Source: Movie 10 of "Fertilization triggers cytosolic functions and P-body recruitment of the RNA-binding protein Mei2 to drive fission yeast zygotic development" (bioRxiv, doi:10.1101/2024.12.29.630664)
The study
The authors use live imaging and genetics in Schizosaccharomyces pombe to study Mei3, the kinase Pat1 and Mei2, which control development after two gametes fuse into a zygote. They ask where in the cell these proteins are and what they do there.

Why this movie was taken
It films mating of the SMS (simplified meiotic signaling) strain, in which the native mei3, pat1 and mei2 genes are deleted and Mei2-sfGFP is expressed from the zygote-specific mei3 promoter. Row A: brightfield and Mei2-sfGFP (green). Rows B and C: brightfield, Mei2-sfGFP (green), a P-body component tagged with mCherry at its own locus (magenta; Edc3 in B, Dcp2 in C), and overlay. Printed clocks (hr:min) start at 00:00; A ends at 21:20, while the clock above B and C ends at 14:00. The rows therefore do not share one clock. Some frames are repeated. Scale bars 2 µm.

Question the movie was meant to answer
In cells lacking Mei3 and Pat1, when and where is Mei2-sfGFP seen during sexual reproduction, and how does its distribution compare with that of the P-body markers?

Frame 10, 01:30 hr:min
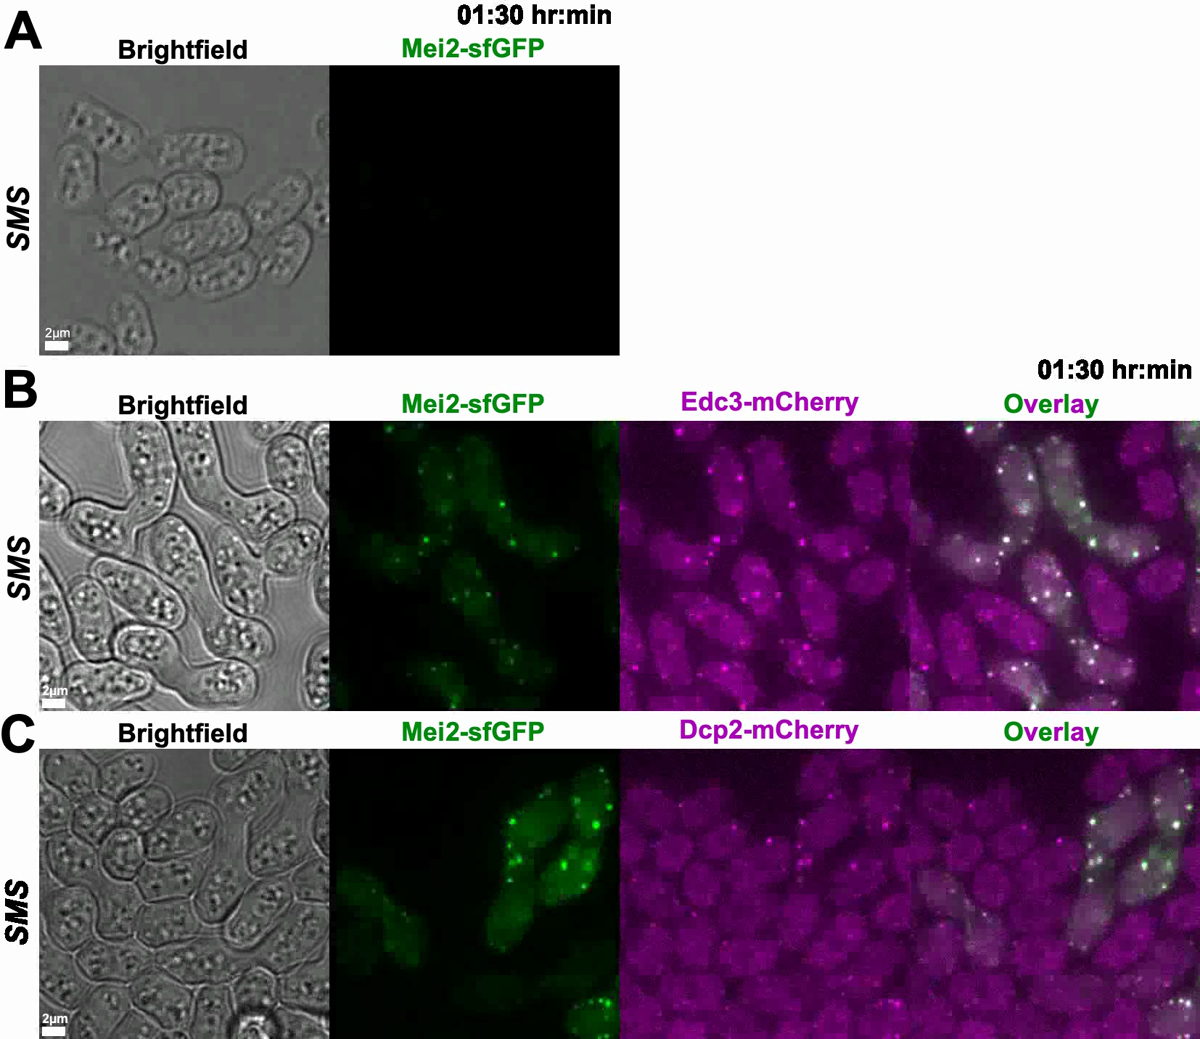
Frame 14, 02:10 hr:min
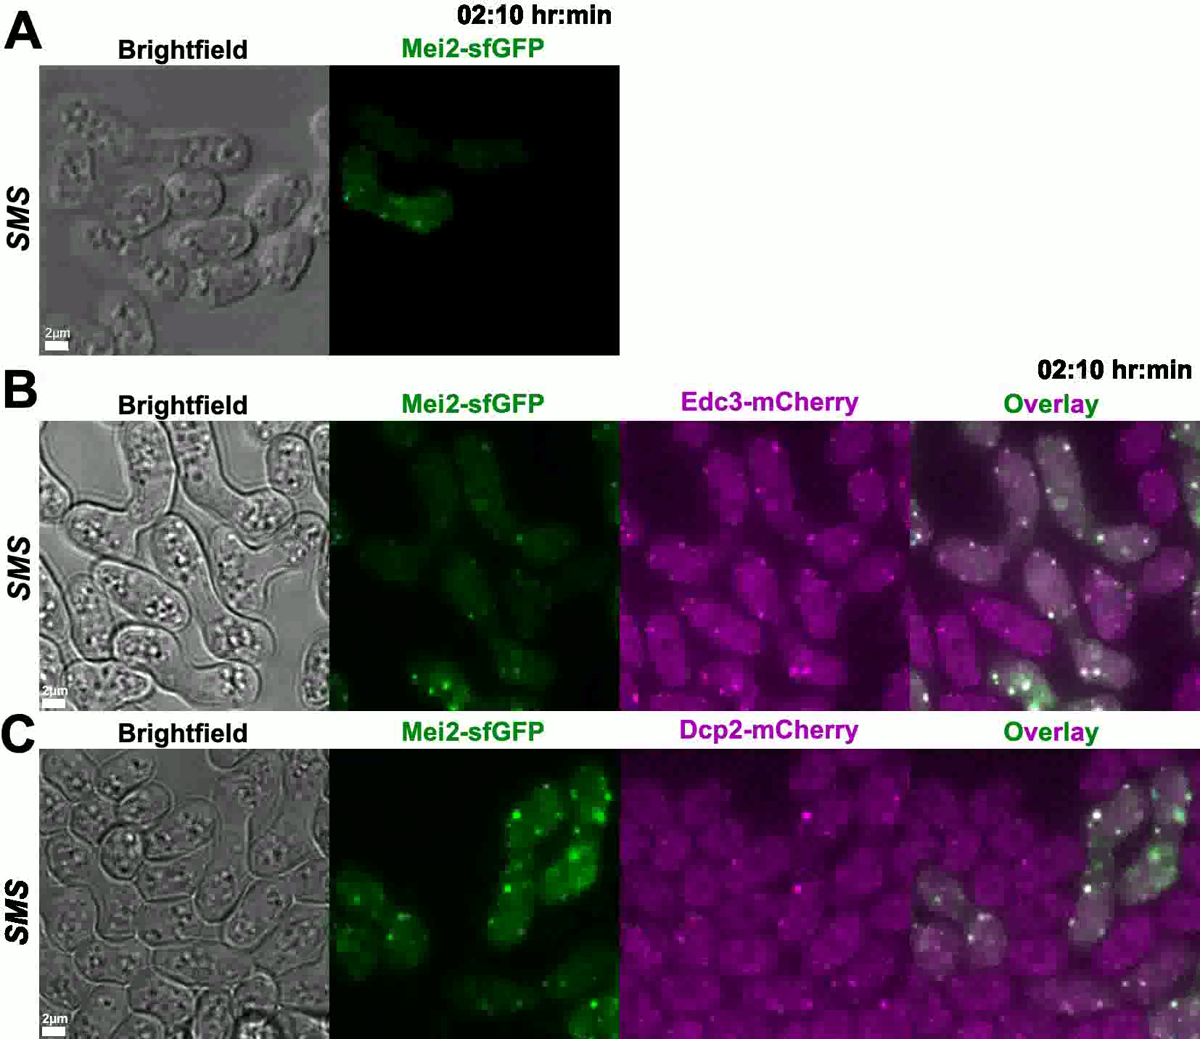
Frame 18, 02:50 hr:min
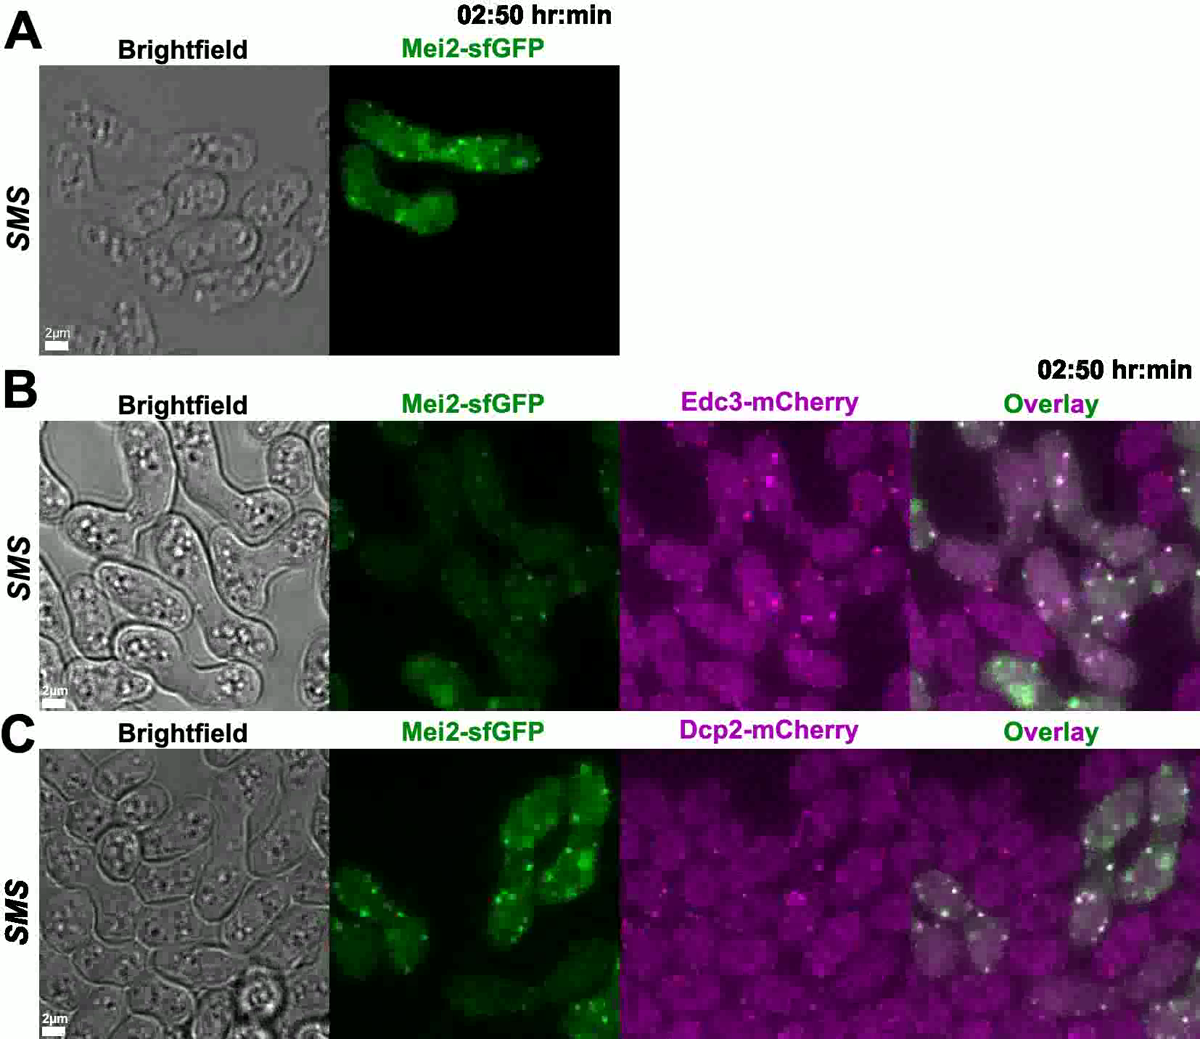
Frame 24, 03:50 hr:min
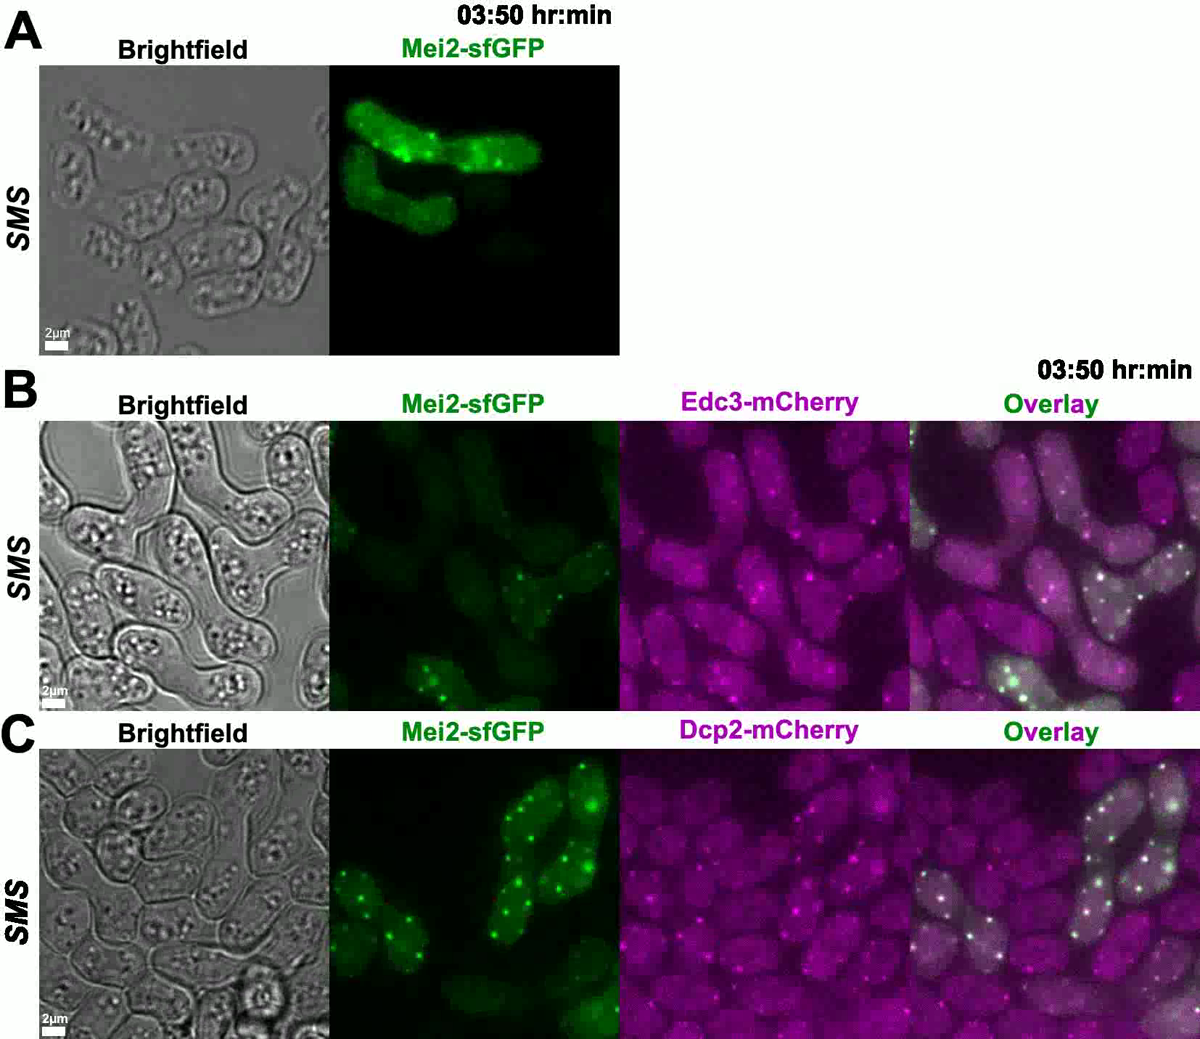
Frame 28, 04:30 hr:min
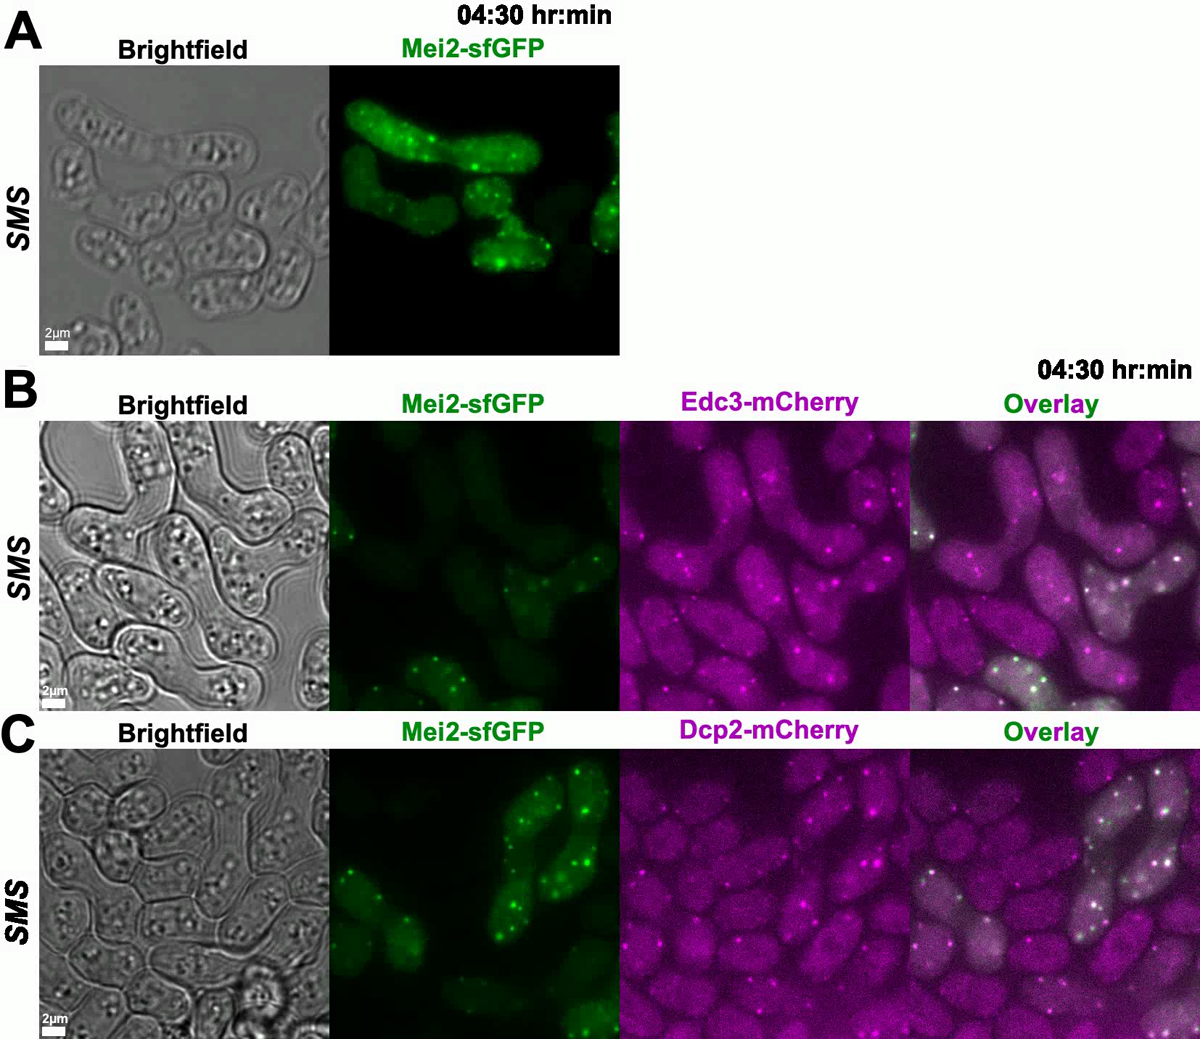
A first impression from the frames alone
Mei2 leaves P-body-like foci while diffuse Mei2 and Edc3 puncta remain. Seen: foci are strong early, then the cytoplasm becomes nearly even while still bright, as in the long zygote by about 05:00-05:40 and the third zygote by about 06:40-07:00. In the Edc3 field, puncta of the marker remain in zygotes whose Mei2 has become even. Simple partitioning by concentration would not predict enrichment falling while Mei2 stays plentiful. Inference: recruitment may be a timed early state, ended by loss of target RNAs, a modification of Mei2, or meiotic progression. Focus drift and compression limit confidence.

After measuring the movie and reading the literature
Mei2 thins out of P-bodies in many zygotes
In fission yeast zygotes of one engineered strain, the protein Mei2 first crowds into RNA-processing granules and later becomes diffuse while the granules remain; in four of eight zygotes where granules were marked, the drop in Mei2 amount clearly cannot explain this.

First, what is missing. The cause was not tested: no SMS cell-cycle-arrest timelapse, stage marker, z-stack or blot is available, and native Mei2 shows no clear loss in Movies 8 and 9. One decisive test gave a mixed result.

After gametes fuse, Mei2 enters P-bodies, granules of the mRNA-decay machinery. In the SMS strain its inhibitor Pat1 is absent, so Mei2 might be expected to stay. In 13 of 13 SMS zygotes, Mei2 foci are strongest early and then fade relative to the cytoplasm. In 8 of 13, half the contrast is gone while Mei2 is still at 75% or more of its maximum; in the other 5 Mei2 is near half.

Is this only less Mei2? I compared Mei2 at Edc3 or Dcp2 spots during the rise and the fall, matching both local Mei2 and spot contrast. In 4 of 8 zygotes enrichment was clearly lower later (for example 0.65 to 0.06 and 0.41 to 0.08). In 3 of 8 it was lower but within noise, and in 1 of 8, the newest Edc3 zygote, it was higher. Off-spot controls were near zero. So amount cannot explain the loss in four zygotes; in the rest it might. The whole-zygote comparison says the same: falling is lower than rising near 40% of maximum in 13 of 13, but equal or reversed at higher levels in three.

Focus, bleaching and compression are unlikely as the main cause, since neighbours in one frame differ: at frames 25-28 one zygote scores 0.08 and its neighbour 0.83. Blocky frames 14-24 do blur timing in the Edc3 field. P-bodies persist, though Edc3 contrast falls 40-50% in two zygotes.

The preprint says SMS foci persisted throughout development. Its Fig. S5C nevertheless shows a zygote punctate at 100 minutes and nearly even, still bright, at 220 minutes, undescribed. It also notes that induced Mei2-SATA puncta in haploid cells are clearest early. What remains new is the measured loss at surviving P-bodies.

Mechanism is inference. Pat1 is deleted. SMS cells enter S-phase 91 ± 23 minutes after fusion (PMC7815208), and arrested SMS cells show foci, but loss times span 80-350 minutes and G2-arrested native-Mei2 zygotes have foci, which speaks against a plain S-phase trigger. End of synthesis, RNA loss or clipped sfGFP stay open.

Next: SMS versus SMS cycΔ5 timelapses with z-stacks, Edc3 and a nuclear marker. Persistent foci in the arrest would support progression; loss on schedule would refute it.

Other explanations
1. Falling Mei2 amount (mass action or saturation). Excluded as sole cause in 4 of 8 zygotes; not excluded in the other 4, where loss in the Dcp2 field comes at about half-maximal Mei2. 0.25 as the main cause in those.
2. P-body remodelling. Edc3 contrast drops 40-50% in z1L and z2, yet matching contrast leaves the effect in 4 of 8. Contributor, 0.25.
3. Focus, bleaching, compression. Zygotes differ within one frame (A f35; B f25-28), and sampled spots are in focus; but rows B frames 14-24 are blocky when z1L-z3 lose foci, so timing there is uncertain. Main cause 0.05.
4. End of new synthesis or nascent RNA as the mei3-promoter pulse ends. Not tested; 0.25. FRAP exchange (t1/2 50 s) weakens the new-protein form.
5. Loss of RNA targets. Not tested; 0.25. meiRNA and mamRNA are each dispensable for foci (Fig. S4D).
6. Clipped diffuse sfGFP. Not tested; 0.1. The diffuse signal continues to vanish, unlike a stable free tag (inference).
These overlap.

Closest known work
Nearest, opened: source preprint 10.1101/2024.12.29.630664. Same strain, foci and markers; pictures the loss in Fig. S5C, notes early-biased Mei2-SATA puncta in haploids, but states persistence in SMS. Left as new: the measured, level-matched fall at Edc3/Dcp2 puncta in 4 of 8 zygotes.
PMC7815208 (opened, passages): built SMS and timed its S-phase; passages returned hold no Mei2 P-body data.
PMC13284301 (abstract only): Arabidopsis P-body composition changes with development.
PMC5614563, PMC7859202 (abstracts only): Mei2 ubiquitination in mitotic growth, not P-body occupancy.
PMC6170507 (abstract only): more Mei2 RNA targets.
Seven searches found no report of Mei2 leaving P-bodies.

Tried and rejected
- Claim of hysteresis at all levels in 13 of 13: rejected, holds only near 40% of maximum; at matched puncta it is clear in 4 of 8.
- Movie 8 paired puncta: 0.04-0.12, no trend, 6 of 6.
- Movie 9 automated foci: no consistent decline, 6 of 6; vacuole edges and nuclear dot contaminate; by-eye impression of fewer foci not claimed.
- Whole-zygote mCherry top-hat: too noisy.
- Late upturn of ratio at very low Mei2: division by near zero.
- Repeated frames after 85 in B and C excluded from puncta tests.

